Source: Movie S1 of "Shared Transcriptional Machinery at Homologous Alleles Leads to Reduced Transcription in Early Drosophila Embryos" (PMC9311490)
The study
The authors film transcription of a reporter gene in living early Drosophila embryos and ask whether an allele behaves differently when its homologous position also carries the reporter.

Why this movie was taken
It is the basic comparison of the two genotypes. The reporter is yellow, driven by the snail shadow enhancer and a 100-bp snail core promoter, inserted on chromosome 3. Left panel, hemizygote: one copy, tagged MS2, from the father. Right panel, homozygote: the same paternal MS2 copy plus a maternal PP7-tagged copy. Blue is His2Av-eBFP2 (nuclei). Green puncta are nascent MS2-yellow RNA bound by MCP-GFP; red puncta are nascent PP7-yellow RNA bound by PCP-mCherry. Spot brightness is proportional to transcriptional activity. Each panel has its own clock (min:s), 00:00 to 57:36 left and 56:15 right; what zero marks is not stated. No scale bar is visible in the frames supplied.

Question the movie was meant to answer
When, where and how strongly is the reporter transcribed in each genotype?

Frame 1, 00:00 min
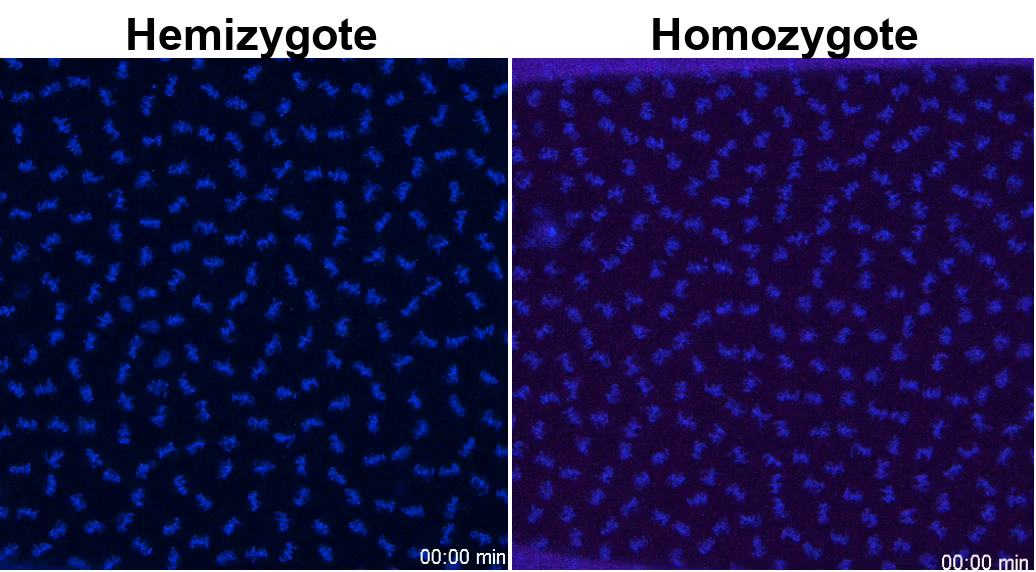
This is the surface of a syncytial fly embryo, where nuclei share one cytoplasm and divide almost in step without membranes between them. In each nucleus the snail shadow enhancer, activated ventrally by the maternal factor Dorsal together with Twist in other work, should drive yellow through the snail core promoter. As polymerases move along the gene, the MS2 or PP7 stem-loops in the nascent RNA gather MCP-GFP or PCP-mCherry, so a punctum reports the polymerases working on one allele at that moment. The hemizygote has only the paternal MS2 allele. The homozygote adds a maternal PP7 allele, so comparing MS2 output between embryos asks whether an active homologue changes its partner's transcription, perhaps by competing for shared factors.

Both embryos are now in mitosis, most likely metaphase. His2Av marks compact chromosome plates seen edge-on, with ragged arms sticking out, and sister chromatids have not visibly parted. Nearly every nucleus is at this stage. One hemizygote figure is an exception: its chromosomes are scattered instead of aligned, which suggests a faulty spindle or failed congression. Neither embryo shows clear MS2 or PP7 puncta, which fits the known shutdown of transcription on condensed chromosomes. The spacing and the long recording ahead suggest the division from cycle 13 into 14, but this frame cannot prove it.

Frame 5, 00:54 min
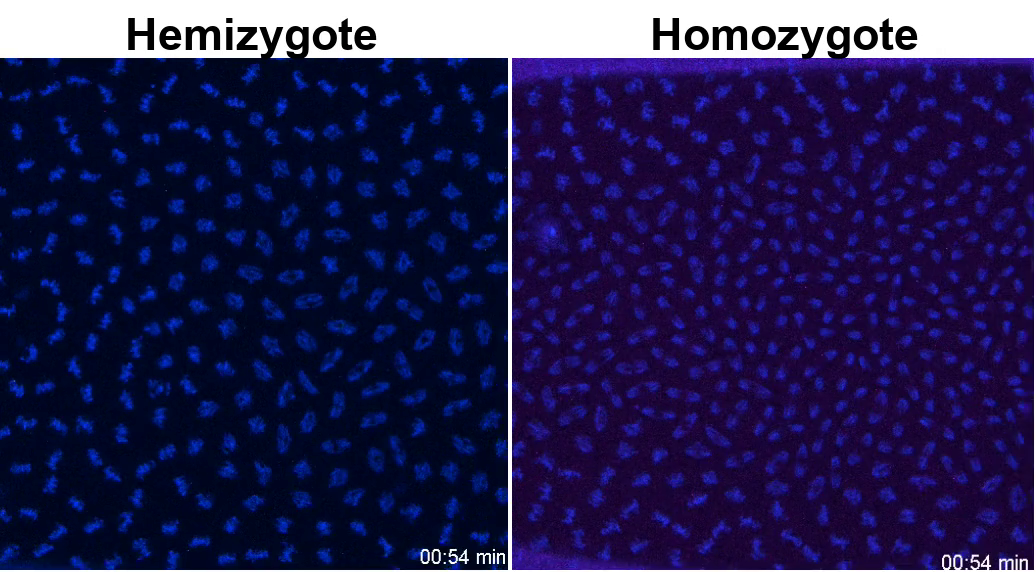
Both embryos enter anaphase as a wave, so sister chromatids part first in one region and later around it. In the homozygote, plates near the middle and toward one side loosen and stretch by 00:27. By 00:54 that region holds paired, separated daughter chromosome sets at roughly doubled density, ringed by elongated, hollow figures still pulling apart, with intact plates beyond. The hemizygote begins about one frame later: its plates are unchanged at 00:27, and at 00:54 elongated figures occupy one side while the rest remain condensed. Its one scattered figure is still unaligned.

Anaphase wavefronts of this kind are known from other syncytial embryos [PMC3813724]. There, a Cdk1 activity wave is thought to sweep the shared cytoplasm and set when APC/C triggers separase to cut cohesin; that probably underlies this front. The lag between embryos need not reflect genotype, since their clock zeros may differ.

Neither reporter shows convincing nuclear puncta, consistent with continued mitotic silence.

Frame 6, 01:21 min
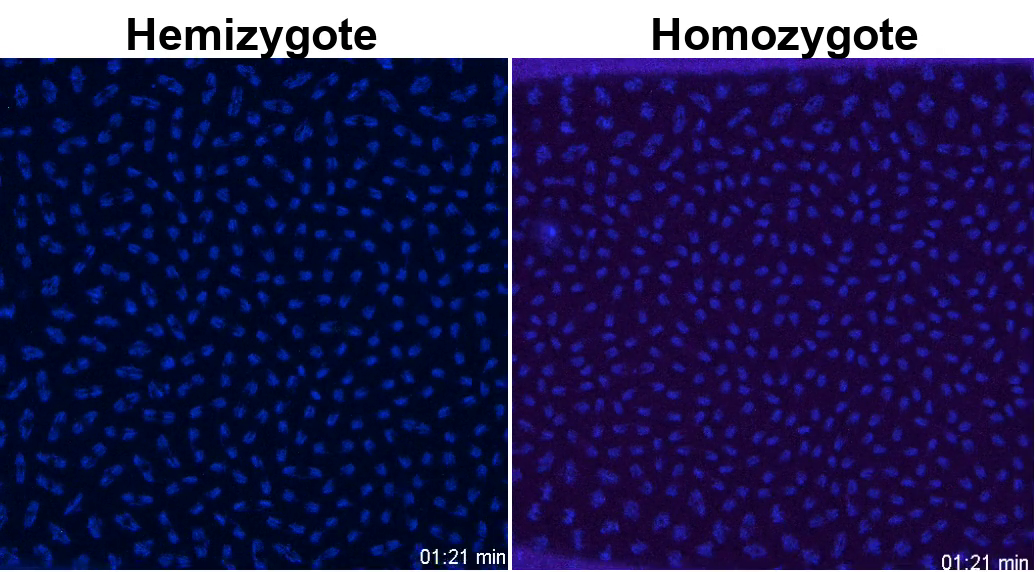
Sister chromatids have now been pulled apart across most of both embryos. In the hemizygote, the side that held stretched, hollow figures now carries compact daughter sets at about twice the density, so separation there took roughly one 27 s interval. Nuclei on the opposite side, plates at 00:54, are now elongated or splitting, which shows the front has crossed the field. In the homozygote it has spread outward from the middle, leaving the least separated figures near the two long edges.

Many daughter sets have ragged tails, and a few pairs are joined by faint His2Av threads, probably long chromosome arms trailing the centromeres. The daughters are already fairly evenly spaced. In other work, kinetochore fibres shorten as the spindle elongates, and microtubules between neighbouring asters help space the nuclei.

The chromosomes remain compact and neither allele shows a convincing punctum, so transcription has not visibly restarted.

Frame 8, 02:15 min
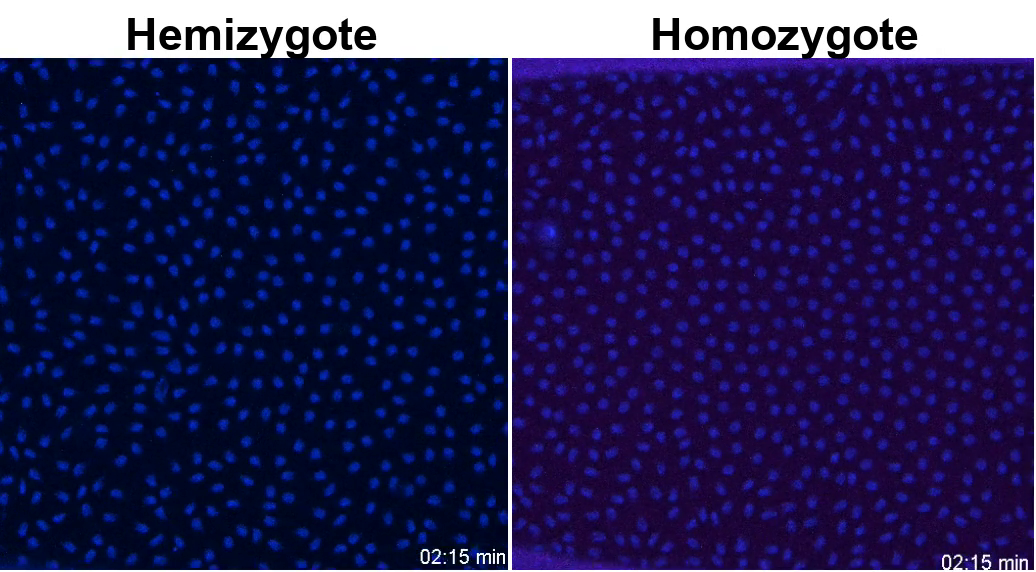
Both embryos have finished separating their chromatids and are passing through telophase. By 01:48 nearly all the stretched figures in the hemizygote had resolved into compact daughter sets, and at 02:15 these are shorter, rounder and mostly free of tails, as trailing arms draw in toward the poles. In the homozygote, the last figures near the long edges have also split. Nuclei in its middle, which divided first, are nearly round, while those near the edges are still about 1.4 times as long as wide, so mitotic exit probably follows the same order as anaphase. In other work, falling Cdk1 activity and phosphatases let chromatin loosen and the nuclear envelope re-form.

A small group of hemizygote nuclei differs. The figure whose chromosomes were already scattered before anaphase stays a splayed, hollow mass instead of giving two clean daughters, and a few neighbours remain enlarged. Unaligned chromosomes entering anaphase make faulty separation more likely than mere delay. In other work such nuclei often sink into the yolk, but none is seen doing so here.

Neither allele shows a convincing nuclear punctum, so transcription has not visibly resumed.

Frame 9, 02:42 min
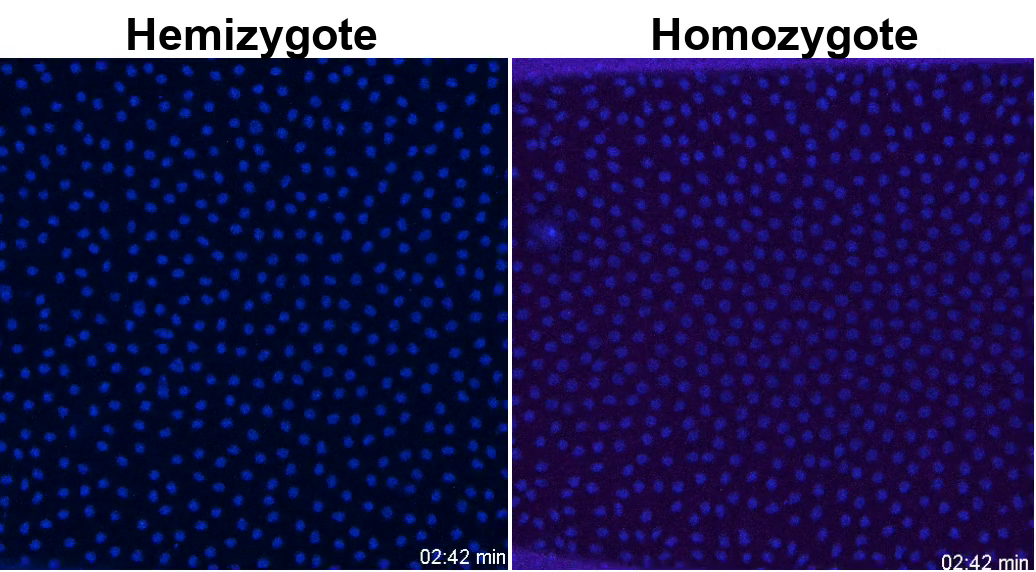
The daughter nuclei are leaving mitosis, and their chromatin is starting to decondense. Over this 27 s the elongated, tailed sets in the hemizygote become rounder, with a mottled His2Av texture, although they have not yet clearly grown. The nuclei near the homozygote's long edges also round up, while those in its middle are already wider and paler, so the middle still leads. The paler signal probably reflects the same histones spread through a larger volume, though a small focus change could add to it. In other work, the nuclear envelope re-forms around now and import swells the nucleus, bringing back transcription factors such as Dorsal.

In the hemizygote, the hollow figure has closed into one compact, elongated mass without resolving into two clear daughters, which favours a failed separation. Its enlarged neighbours persist and are as bright as normal nuclei, so they probably carry excess or unevenly shared chromatin.

Neither MS2 nor PP7 gives a convincing punctum. Polymerases may not yet have restarted, or too few may have transcribed the stem-loops to be detected.

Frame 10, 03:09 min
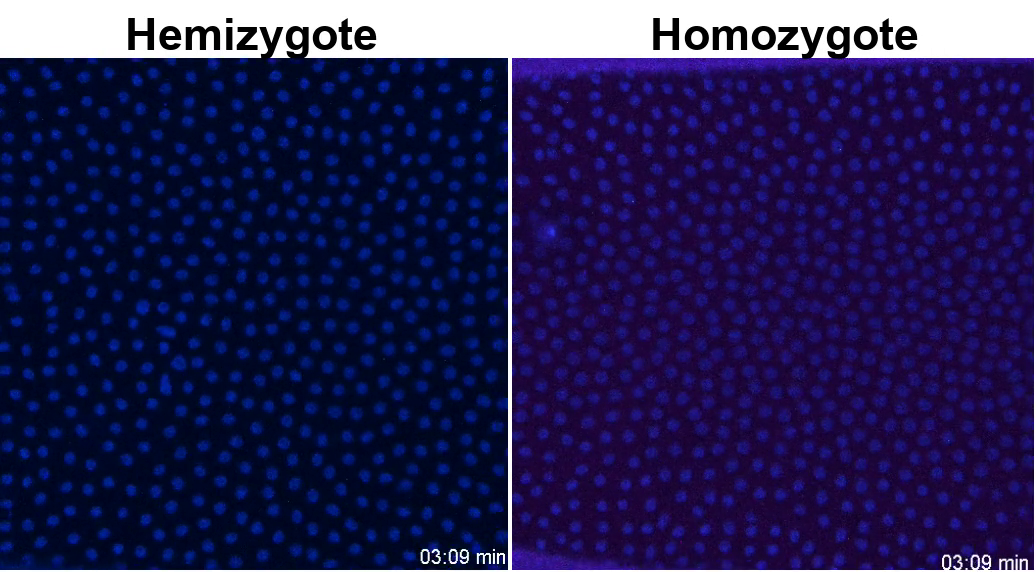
The daughter nuclei are moving into interphase, and their chromatin is spreading to fill growing nuclei. In the hemizygote, the small, angular sets of 02:42 are now rounder, wider and paler, most clearly on the side away from the abnormal nuclei. In the homozygote the middle is still ahead, with broad, faint nuclei there and smaller, brighter ones near the long edges. Rounding and widening together favour true decondensation and swelling over a focus change alone. In other work, import through newly assembled pores drives this growth and brings in transcription factors and polymerase.

The hemizygote's abnormal group persists: a few nuclei remain large or elongated and irregular while their neighbours round up, which further supports faulty separation over mere delay.

A few isolated specks appear in both embryos, but they are too sparse and faint to call MS2 or PP7 transcription. The chromatin is reopening before detectable reporter output, probably because enhancers and promoters must be re-engaged and polymerases must then reach the stem-loops.

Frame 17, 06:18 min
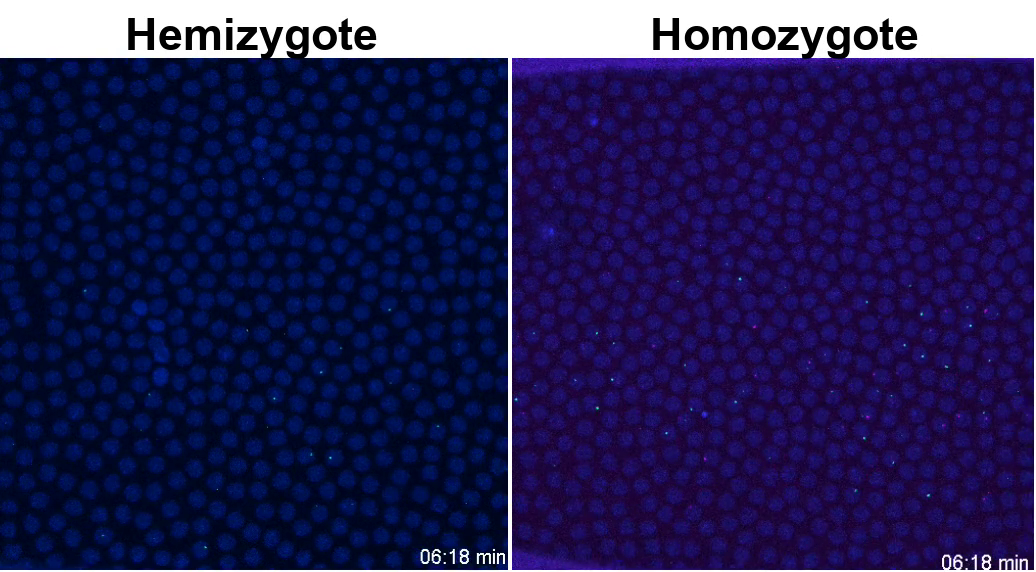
The reporter has switched on: polymerases are now transcribing yellow in scattered nuclei of both embryos. In the homozygote, three weak MS2 puncta appear at 04:57 and persist, and MS2 is clear by 05:24, when the first PP7 puncta also show. The hemizygote's first clear MS2 puncta come at 05:51, about two frames later; its slightly later anaphase could explain much of that. By 06:18 active nuclei lie mostly in one half of each field, probably the ventral snail domain, where in other work Dorsal and Twist engage this enhancer.

Most nuclei there are still silent, so onset is staggered rather than synchronous. In the homozygote, MS2 and fainter PP7 puncta mostly appear singly, suggesting that each allele starts independently. About 26 MS2 puncta show in the homozygote against 11 in the hemizygote, but early counts from one embryo each cannot establish a genotype effect.

The nuclei swelled quickly until about 04:30, then more slowly, evening out the homozygote's middle-to-edge difference. The hemizygote's abnormal nuclei are now clearly brighter than their neighbours and misshapen, probably with poorly decondensed or excess chromatin.

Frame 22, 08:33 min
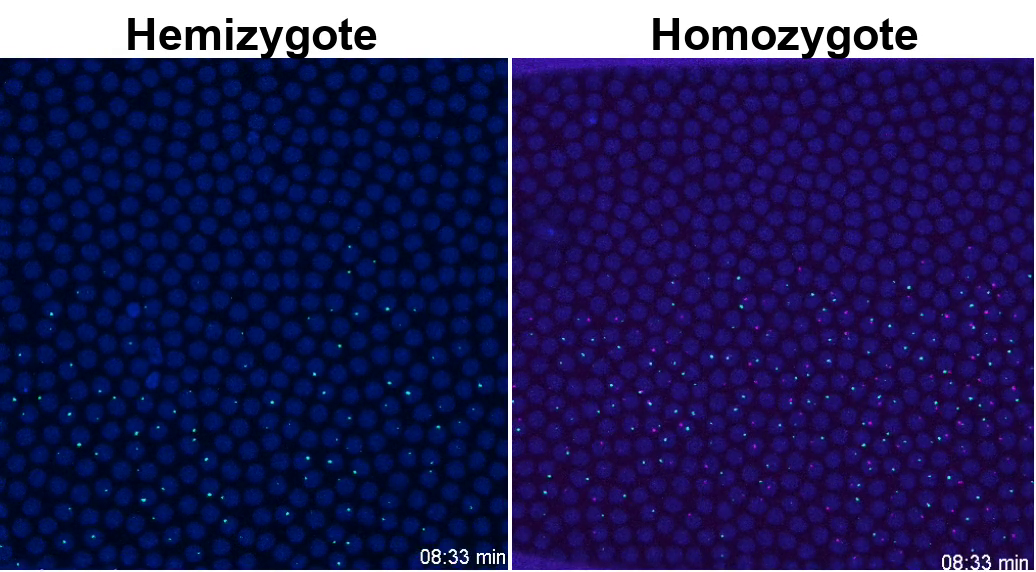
Transcription is spreading rapidly through the snail domain. Far more nuclei are active by 08:33, while those on the other side of a fairly clear border stay silent. This recruitment within a fixed region fits spatial control by ventral activators, with each allele firing after its own variable delay.

In the hemizygote, early MS2 puncta mostly persist and many brighten over several frames, probably as successive polymerases fill the gene. In other work, elongation at about 2-3 kb per minute makes this take minutes. The hemizygote still trails the homozygote by about two frames in the share of its nuclei recruited, the same lag as at onset, so both seem to follow a similar recruitment course from slightly different starts. Detectable MS2 puncta are about equally bright in the two panels at this stage, although weak ones are missed and the panels' display scaling may differ.

Some homozygote nuclei now show separate MS2 and PP7 puncta, so both alleles can be active without visibly touching.

Two of the hemizygote's abnormal nuclei shrink and fade, one almost vanishing, as expected if they are sinking from the surface layer; their fate below is unseen.

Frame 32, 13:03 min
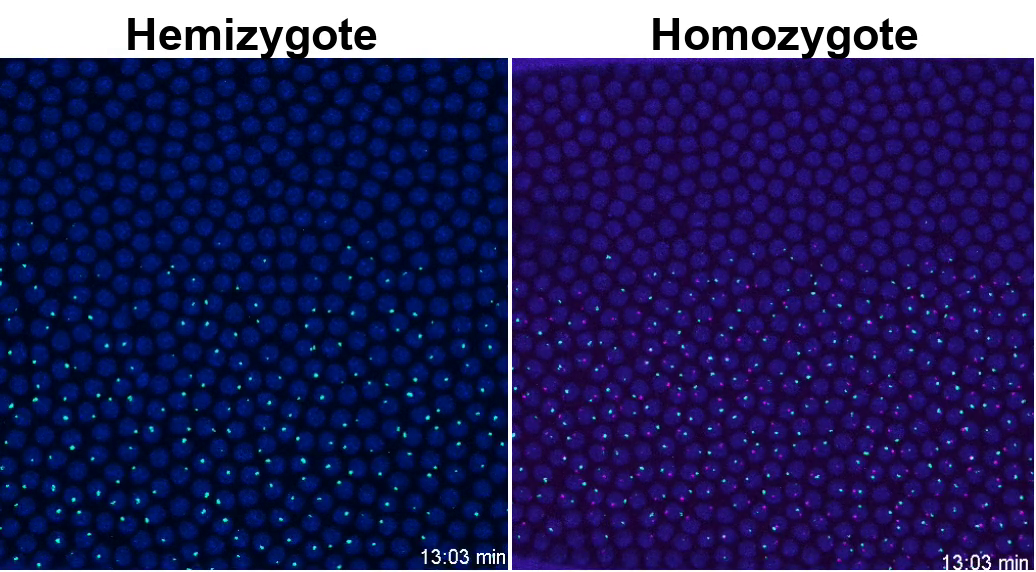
The snail domain has gone from scattered firing to widespread recruitment: by 13:03 most hemizygote nuclei within it carry an MS2 punctum, and most homozygote nuclei show MS2, PP7 or both. New nuclei join fastest until about 11:42. Recruitment then slows without stopping, while puncta keep brightening, as expected when polymerases load repeatedly and fill the gene. The border fills in and moves outward by less than one nuclear row, and nuclei beyond it stay silent, supporting a fixed ventral activator threshold.

The hemizygote has nearly caught up, so its early deficit was largely one of timing. Its MS2 puncta have drawn ahead in brightness: starting about equal near 08:00, they are now larger and roughly a quarter brighter than the homozygote's. Reduced output per allele when both are active, perhaps through competition for shared factors, would fit. A constant display difference would not by itself create a growing gap, but unknown scaling and faster bleaching in one embryo still limit the comparison. A few hemizygote puncta look elongated or doubled, possibly replicated sister copies.

The remaining abnormal hemizygote nuclei shrink one after another, leaving a small remnant, which strengthens the case for sinking from the surface layer.

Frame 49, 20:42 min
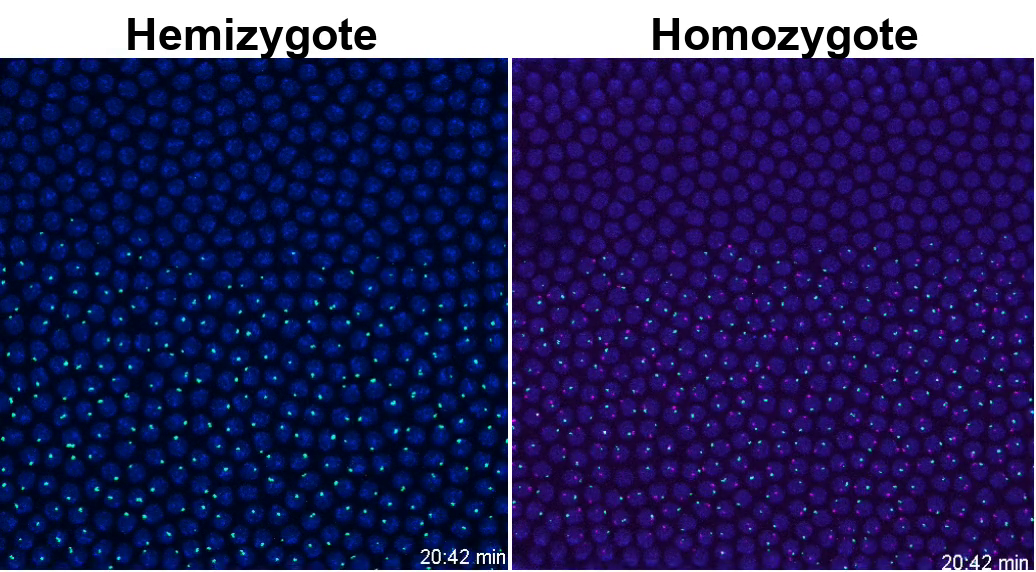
Transcription has moved from recruitment to sustained output, and the two genotypes now diverge in brightness. The last domain nuclei join by about 16:00-17:00, and most keep their puncta, which requires repeated polymerase loading because each nascent transcript is eventually released. The hemizygote's MS2 puncta brighten until about 21:00, whereas the homozygote's peak near 13:30 and then dim by about 15%, so the hemizygote's are roughly 1.7 times brighter by 20:42. This would fit lower initiation per allele once both are fully active, but faster bleaching or a depth difference in the homozygote remains possible.

Late activation and flicker are concentrated at the border: a lone homozygote MS2 punctum there fades by 14:24, while others appear and the hemizygote's margin fills in. The domain widens by less than one nuclear row, so marginal nuclei probably sit near the activator threshold and fire intermittently.

About three quarters of MS2-active homozygote nuclei also show PP7, mostly at a separate site, with under a fifth of these signals overlapping.

The hemizygote's nuclei gain brighter His2Av foci, probably compacting heterochromatin, though apical chromocentres entering focus could contribute; homozygote nuclei remain more uniform. Neither embryo has re-entered mitosis about 20 minutes after anaphase, strengthening the case for cycle 14.

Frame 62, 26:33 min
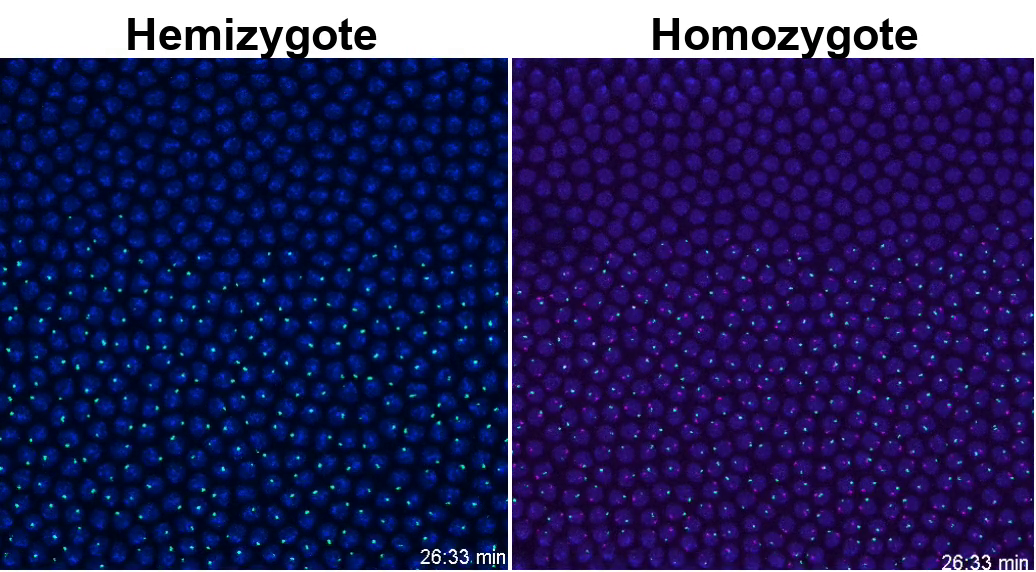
Transcription in the snail domain is on a plateau. Nearly the same number of nuclei stay active in both embryos, and MS2 brightness changes little: hemizygote puncta are only about 5% weaker by 26:33 and the homozygote's are steady. The brightest hemizygote puncta lose slightly more than the rest, but size and shape are almost unchanged, so new initiation must still roughly replace the polymerases that finish. The hemizygote's advantage in MS2 brightness therefore persists at about 1.6-fold. That points to a maintained difference between these two recordings, with the same display caveat.

The border still holds. An outlying hemizygote nucleus loses its MS2 punctum after 21:36, shows one again at 24:45 and flickers afterwards, and a neighbour has one by 26:33. This supports intermittent firing near the activator threshold more than steady expansion.

In the homozygote, MS2 and PP7 remain active together in many nuclei, mostly as separate spots, so the two alleles show no widespread stable pairing. In other work, pairing of homologous loci is still rising step by step at this age [PMC8294847].

The hemizygote's His2Av foci continue to sharpen, while homozygote nuclei stay uniform. That could reflect a difference in imaging depth or age as well as chromatin.

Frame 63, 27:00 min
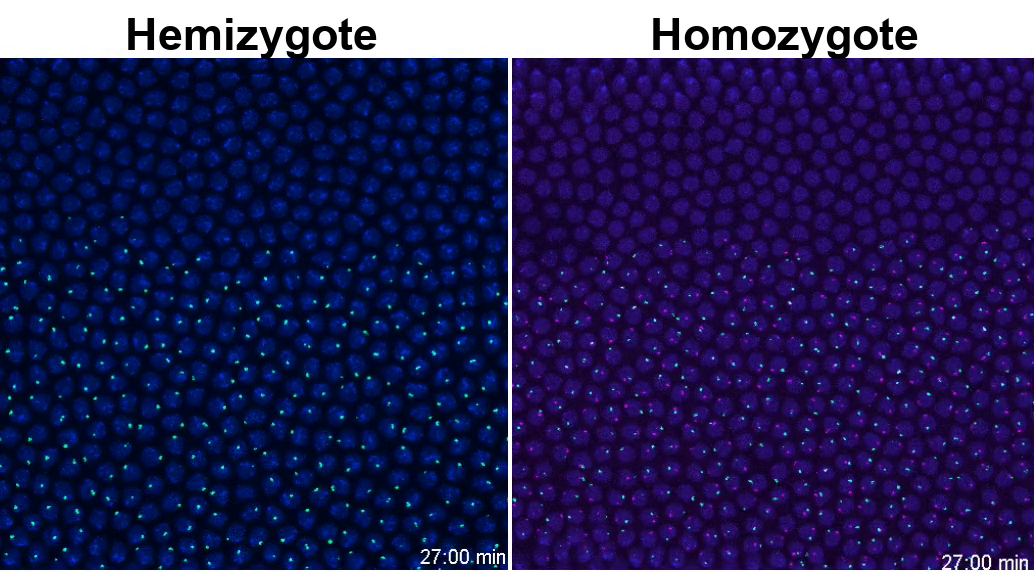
Transcription holds steady over these 27 s: at least 95% of active nuclei in each snail domain keep their MS2 punctum, and the border stays put. This short persistence says little about new initiation, because at the 2-3 kb per minute known from other work a polymerase advances only about 1 kb per interval, so transcripts already under way can keep a punctum visible.

At the hemizygote's border, both outlying nuclei keep weak MS2 puncta, probably carrying few polymerases. A very faint new spot near the margin is too close to frame-to-frame flicker to count as activation. In the homozygote, MS2 and PP7 remain active together, mostly at separate sites, so neither allele visibly silences the other.

His2Av dims by about 5% in a single step in both embryos, and the hemizygote's foci become fainter, including in nuclei that do not transcribe the reporter. So fast a change more likely reflects an imaging or focus shift than chromatin remodelling, which weakens the earlier suggestion of compacting heterochromatin.

